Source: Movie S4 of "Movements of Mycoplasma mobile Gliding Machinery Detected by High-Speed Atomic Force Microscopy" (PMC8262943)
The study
M. mobile is a flask-shaped bacterium, without a peptidoglycan wall, that glides on solid surfaces. Earlier electron microscopy described chains of particles inside the cell as part of its gliding machinery. The authors fix cells to glass and scan their upper surface with a fine probe, with or without sodium azide, an ATPase inhibitor.

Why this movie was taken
It is the recording without sodium azide, to compare with three azide concentrations. The strain carries gli521 (P476R), a mutation that increases binding; cells were held on silane- and glutaraldehyde-treated glass in buffer with glucose. There is no fluorescent marker: the orange scale shows relative surface height (brighter presumably higher). The authors call the spots particles. Single panel, 200 × 200 nm, 100 × 100 pixels, 200 ms per frame, clock 0.0 to 16.2 s. The authors describe bandpass filtering, drift correction and averaging of three consecutive frames. The cell front points to the upper right.

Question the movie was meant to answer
Without inhibitor, do the particles keep or change their positions and heights over time, and how do neighbours compare?

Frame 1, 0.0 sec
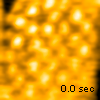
Beneath the membrane of this *M. mobile* cell lies a field of discrete particles, probably part of its gliding motor. With no peptidoglycan wall, the soft envelope can yield to the probe, so stiffer structures inside can stand out as height. In other work, the internal chains are built of paired units related to F1-ATPase, spaced 31 nm apart along the isolated chain [PMC8406192]. ATP hydrolysis there is thought to drive, through the surface proteins Gli521 (the crank) and Gli349 (the leg), repeated catch, pull and release of sialylated oligosaccharides on the substrate [PMC6935860]. Here the cell is held on treated glass, with glucose to sustain ATP and a Gli521 mutation that strengthens binding. Without azide, the recording asks whether particles shift or change height while the motor can be fuelled.

At 0.0 s many particles are resolved, with close neighbours roughly 30 nm apart, near the known chain spacing, and some line up in short rows, although chain membership is uncertain. The surface falls away on both flanks of the front-pointing axis. Heights are uneven: several particles near the left flank stand tall, as do one in the middle and two toward the right, while most others, especially toward the rear, are lower, and a few appear joined or elongated. These differences could reflect motor states, depth below the membrane or uneven probe contact. One smoothed, time-averaged image cannot show activity; it sets the baseline.

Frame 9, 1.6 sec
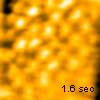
Individual particles change height within about a second while the array largely keeps its layout, and they do not move in step. Beside the tall flank, one particle sinks gradually, mostly after 0.6 s, whereas a neighbour inward and rearward of it, in the next row, rises by 0.6 s and stays tall. The joined pair from 0.0 s resolves into two separate particles. A particle near the opposite flank drops by 0.6 s, and one toward the rear rises around 0.8 to 1.0 s and then subsides. The tall-flank pattern was therefore partly a momentary state.

One flank particle also shifts inward by roughly 10 nm, mostly after 0.8 s, across the gliding axis. Nearby particles do not share that shift, so uniform drift cannot explain it. Probably the internal ATPase-like units change conformation or tilt semi-independently, pushing the soft membrane up or letting it sink. Thermal membrane motion or variable probe contact remains possible; ATP dependence needs the azide comparison, and averaging blurs faster steps.

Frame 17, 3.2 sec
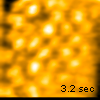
The array keeps its layout while individual particles rise, sink and partly recover on their own schedules. Near the tall flank, one particle stands high until 1.8 s, drops by 2.2 s and has only partly recovered, with an elongated outline, by 3.2 s, yet its frontward neighbour stays tall throughout. Toward the rear, one particle rises to a peak around 2.2 to 2.6 s and then subsides. In the middle, another climbs gradually and remains tall.

Two neighbours about 40 nm apart end with reversed heights: the frontward one sinks by 2.2 s, while the rearward one rises mainly after 2.4 s. Because each changes in place and at a different time, this is neither one particle travelling nor a simultaneous exchange. Such local, staggered changes argue against whole-cell bobbing. Probably units switch conformation or tilt largely independently, though one sequence cannot exclude delayed coupling, and local membrane fluctuation remains possible.

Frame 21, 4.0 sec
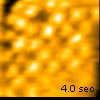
Particles now shift sideways as well as rise and sink, so at least some units appear able to rock within a largely fixed array. Near the left flank, facing the cell front, one particle's high point moves rearward by roughly 8 nm through an elongated shape. Its neighbour changes from a two-lobed shape into a compact, taller particle by 3.6 to 3.8 s, displaced inward and slightly rearward. The two close up by about 6 to 8 nm while a tall particle in the middle barely moves, so uniform drift cannot explain it. Tilting or reshaping units under the soft membrane is likely, though uneven membrane contact could also move a peak.

Neighbours about 33 nm apart on the right side, in one row along the gliding axis, change oppositely: the frontward one rises, clearly by 3.8 s, as the rearward one sinks, mostly after 3.6 s. This overlap leaves local coupling possible, but a single instance, smoothed over three frames, could be chance. Toward the rear, another particle fades gradually, showing that height loss is not always abrupt.

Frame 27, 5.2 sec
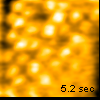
Particles keep switching height independently, and some hold their new height for at least several frames. Toward the rear, one barely visible at 4.0 s emerges from about 4.6 s, stands clear by 4.8 s and stays tall, so an apparent gap in the array can hold a lowered unit. On the right side, the rearward member of the pair that had changed oppositely recovers by 4.4 s while its frontward partner remains tall, weakening the case for strict alternation. Its neighbour toward the right flank, about 27 nm away, has meanwhile sunk. Two tall particles in the middle stay high throughout.

A particle near the rising one changes from elongated to two-lobed, with peaks roughly 8 nm apart, by 5.2 s. Near the left flank, one particle sinks, mostly after 4.8 s, as two others become more prominent. Units are probably changing conformation or tilting on separate schedules, with varied dwell times; local membrane fluctuation or altered probe contact could still contribute.

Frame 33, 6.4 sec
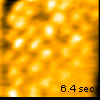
Neighbouring units change height in opposite directions more than once here, but without a fixed alternation. On the right side, the rearward member of the earlier opposing pair sinks again by 5.6 to 5.8 s and stays low, and its frontward partner then rises to a peak around 6.2 s. Near the left flank, one particle loses height gradually until about 6.0 s as its inward neighbour rises, yet by 6.4 s it is tall again while the neighbour stays high. Their peaks also separate by about 6 nm. A third particle, directly outward of the first and about 20 nm away, peaks around 5.4 to 5.8 s and has almost sunk away by 6.4 s.

Toward the rear, the two-lobed particle becomes one lower peak by 5.8 s, and the unit that had re-emerged near 4.8 s declines partly after about 5.8 s, giving it a high phase of roughly one second. Two tall middle particles persist. Probably units switch or tilt reversibly on separate schedules; weak local coupling through a chain or shared membrane is possible, but chance overlap remains plausible.

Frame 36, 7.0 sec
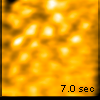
One unit near the left flank switches up as neighbours on two sides of it sink, so the motor-like array again shows local, opposite height changes without a wholesale rearrangement. The rising unit, directly frontward of the persistently tall flank particle, emerges by 6.6 s and is tall and elongated along the gliding axis by 6.8 s. The neighbour about 26 nm away toward the flank has lowered by 6.6 s, and its peak ends about 7 nm farther outward; the neighbour inward and rearward, in the next row, declines more gradually. Two tall middle particles barely change.

Several rearward units also fade over the same interval, mostly after 6.6 s, and relief there shrinks. The lowering does not extend everywhere: a unit inward and rearward of the tall flank particle rises, and several on the right side gain height. This partly shared change tempers the earlier emphasis on independence: a regional change in membrane support or probe contact could add to unit-by-unit conformational change or tilting. The opposite changes near the flank are harder to explain that way. Coupling through a chain or membrane remains possible, but not shown.

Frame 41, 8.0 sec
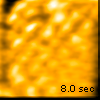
Most rearward units remain low and the relief there fades further, reaching its lowest so far by 8.0 s, while two units at the rear of the left flank rise against this trend. These two, about 20 nm apart, rise in turn, one from about 7.2 s and the other mainly by 8.0 s. The units that had faded by 7.0 s rise only briefly, around 7.2 to 7.6 s, or stay low. Inward and rearward of the persistently tall flank particle, a unit in the next row stretches, becomes two-lobed at 7.4 s and largely sinks by 7.8 s. Another unit about 40 nm farther front and inward is tall only around 7.4 to 7.6 s. The broad lowering could be switching of many units or a regional change in membrane support or probe contact.

The unit directly frontward of the tall flank particle broadens and dips slightly at 7.2 to 7.4 s, then stands tall again from 7.6 s with its peak roughly 7 nm frontward and outward. Such a reset probably reflects tilting or a conformational change in a unit that stays anchored. Two units on the outer left flank also rise, mostly by 8.0 s, though filtering beside the steep cell edge could exaggerate them. The staggered timing favours local switching there, without establishing ATP dependence.

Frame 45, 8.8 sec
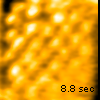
The rear half of the array regains relief while neighbouring units again swap prominence and the layout holds, so the flattening at 8.0 s was reversible. At the rear of the left flank, the two units about 20 nm apart that had both risen by 8.0 s now diverge: the outer one becomes compact and very tall by 8.6 s, while the inner one peaks around 8.2 s and then lowers. Near the right flank, one unit declines as its outward neighbour, about 28 nm away, emerges weakly. A middle unit appears from 8.2 s and stays clear, while the unit about 30 nm outward and frontward, tall for most of the recording so far, loses height. A left-flank unit grows from about 8.4 s as a tall unit about 40 nm away, nearer the front, fades into a broad patch.

By 8.6 s, units line up more clearly in rows parallel to the gliding axis, roughly 28 nm apart and separated by lower grooves. This fits internal chains, though filtering can sharpen such rows. Probably units fixed within chains switch or tilt locally; opposite changes occur too irregularly to establish coupling, and membrane fluctuation remains possible.

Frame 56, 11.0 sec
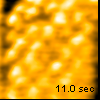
Units keep switching reversibly, but their high phases differ in length. On the left side, two units roughly 36 to 40 nm apart along the gliding axis take turns. The frontward one dips at 9.2 s, stands tall at 9.8 to 10.4 s as its rearward partner flattens, then lowers by 10.6 s as the partner recovers. The left-flank unit that had been growing peaks around 9.2 to 9.6 s and shrinks from 10.0 s. A middle unit, tall for the first seven seconds, sinks further to a low near 10.0 s, then rebounds by 10.8 s. By contrast, two units about 70 nm apart in one right-side row rise by about 10.0 s and are still tall at 11.0 s, and the compact rear unit remains high throughout.

One row outward of that pair, the middle unit that had appeared at 8.2 s sinks by 9.2 s and has not returned by 11.0 s; its rearward neighbour is low too, leaving a patch that interrupts the rows seen at 8.8 s. The rows therefore depend partly on momentary unit heights, although most positions persist. Probably anchored ATPase-like units change conformation or tilt with variable dwell times. The alternation hints at coupling within a chain, but chance or local membrane fluctuation could produce it too.

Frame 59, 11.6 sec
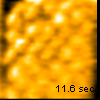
The two right-side units that had stayed high now leave that state together, ending high phases of somewhat over a second. Both sink mostly after 11.0 to 11.2 s although they lie about 70 nm apart in one row, and the unit between them changes little. Several neighbours toward the right and rear also flatten, and the middle unit that had rebounded by 10.8 s sinks again. On the left flank, by contrast, an outer unit emerges while two inward of it stand taller, and a tall unit nearer the front barely changes. The system is therefore not losing height everywhere, but such broad right-side lowering could include a regional change in membrane support or probe contact as well as switching of individual units.

In the next row outward, two faint, elongated swellings appear in the low patch by 11.6 s, barely above the surrounding surface and close to where units had stood before. The patch may therefore hold lowered units, though swellings this weak cannot show it. The unit between the sinking pair becomes rounder while staying roughly in place, as a unit that reshapes or tilts on a fixed anchor might.

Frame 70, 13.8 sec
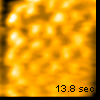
Left-flank units first link into a low ridge, then separate again, as if members of one chain tilt or reshape while staying anchored. By 12.8 to 13.0 s three successive units stretch and link along the gliding axis: the frontmost grows very tall while the middle one lowers. From 13.4 s the ridge breaks up between front and middle as the frontmost becomes compact and lower, its peak ending about 8 nm inward, across the row. The outer unit beside the middle one rises by 12.4 s, fades by 13.0 s and stands tall by 13.8 s, now only about 14 nm from it.

Nearer the front, the long-lived tall unit dips around 12.4 to 12.8 s as its rightward neighbour, about 36 nm away, rises; both reverse by 13.0 s. A few right-side units regain some height by 13.8 s, so the earlier flattening was partly reversible, but the rear stays mostly smooth after a brief rise of one unit around 12.4 to 12.8 s. Chain-linked coupling is plausible, but membrane fluctuation or chance overlap could produce these pairings, and filtering may help join close peaks.

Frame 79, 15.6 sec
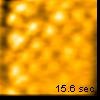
Several left-side units stretch along the gliding axis at about the same time, as if tilting or reshaping along chains that run that way. By 14.2 to 14.4 s the inner member of the close flank pair and the unit frontward of it both elongate. In the neighbouring row, about 30 nm away, two units link into a low ridge that is clearest around 14.8 s, lasts until about 15.2 s and then separates as its frontward member becomes compact. The frontward unit of the first row grows very tall by 15.0 s, then lowers, its peak ending about 7 nm outward of its place at 13.8 s. The close pair's outer member gradually loses height and merges with its inner partner.

Nearer the front on that flank, two units about 20 nm apart reverse: the inner one is tall until 14.6 s and fades as the outer one rises, mostly from about 14.8 s. Two tall middle units persist throughout. Rearward units away from the left flank stay low and fade further, so activity is now visible mainly at the left flank and toward the front. The similar stretching tempers strict independence; chain coupling is plausible, but regional membrane deformation could also align these shapes.

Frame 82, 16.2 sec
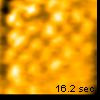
Units keep rising and sinking in place to the end of the recording, and one pair reverses again. Near the front of the left flank, the outer of the two units about 20 nm apart sinks by 15.8 s while its inner neighbour rises, mostly from 16.0 s. This undoes the exchange seen after 14.4 s, making that pair a stronger candidate for local coupling, though two exchanges could still be chance.

The merged flank pair separates again by 16.0 s, so its members had remained distinct. The unit about 40 nm frontward lowers gradually, while a rearward middle unit rises from 16.0 s and stretches along the gliding axis. Two tall middle units persist.

Over 16 s, most positions last while heights change over fractions of a second to seconds. Anchored ATPase-like units probably tilt or change conformation; passive membrane fluctuation remains possible until the azide recordings are compared.

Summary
*M. mobile* has no peptidoglycan wall, so units beneath its soft membrane can probably be felt by the probe as particles. From other work, these are thought to be internal chains of F1-ATPase-related units, 31 nm apart [PMC8406192], that power Gli521 and Gli349 in gliding. At 0.0 s the array shows particles of uneven height roughly 30 nm apart. By 1.6 s single units had risen or sunk, and some peaks had shifted by up to about 10 nm, as if anchored units rock or reshape. Low phases hid units rather than removing them: a rear unit that had faded by 4.2 s stood tall again near 4.8 s. The rear flattened by 8.0 s, recovered by 8.8 s, then stayed mostly smooth from about 11.6 s. Rows along the gliding axis, about 28 nm apart, were clearest at 8.6 s. Left-flank units linked into low ridges at 12.8 to 13.0 s and around 14.4 to 15.2 s, then separated. Switching continued to 16.2 s in a largely recognisable layout. Conformational change fuelled by ATP is likely, but passive membrane motion is not excluded.

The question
Without azide, particles largely keep their positions but change height over fractions of a second to seconds; positions scatter by only about 2 to 5 nm in each direction, with occasional shifts of up to about 10 nm. Comparing 0.0, 4.0, 8.0, 11.6 and 16.2 s shows this clearly. Neighbours mostly change on separate schedules: across the whole recording, height changes of close units are on average no more alike, or more opposite, than those of distant units. Particular pairs do oppose one another (3.6 to 4.0 s; 6.4 to 7.0 s; 14.4 to 16.2 s), the pair at the front of the left flank over most of the recording, while others lower or stretch together (11.0 to 11.6 s; 14.4 s). So general coupling is not shown, though local coupling in a few pairs remains possible. The movie answers position and height clearly, coupling only partly, and ATP dependence not by itself. In the three companion azide recordings the height pattern persisted longer over 10 s, most at the highest dose; this fits ATP-dependent motion, but each is one cell scanned more slowly. Three-frame averaging hides faster steps, filtering makes heights relative, and the tallest units reach the top of the display scale.

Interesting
First, a low patch between the left flank and the middle stays low at 0.0, 4.0, 8.0, 11.6 and 16.2 s, although other gaps refill. It could be a break between chains or a missing unit. I am fairly sure it persists, but unsure why. Electron tomography of the same scanned cells could test this.

Second, one middle unit toward the front stays tall from about 3.4 s to the end, while the unit behind it in the same row, tall until about 7.6 s, sinks by 10.0 s, rebounds briefly at 10.8 s, and is low again until about 13 s. The steady one may be paused, or simply better supported. Moderately sure; longer recordings at varied ATP in permeabilised cells would measure dwell times.

Third, the right-rear region has distinct particles at 0.0 s but is mostly smooth after about 11.6 s, apart from brief rises such as one unit at 16.2 s, while the left flank keeps strong relief. A similar flattening at 8.0 s reversed, so permanent inactivation is not needed; units may be switched low, or the membrane may have lifted or probe contact changed. The flattening is clear, its cause uncertain. Rescanning with different forces and directions, alongside unfiltered height data, would separate these.

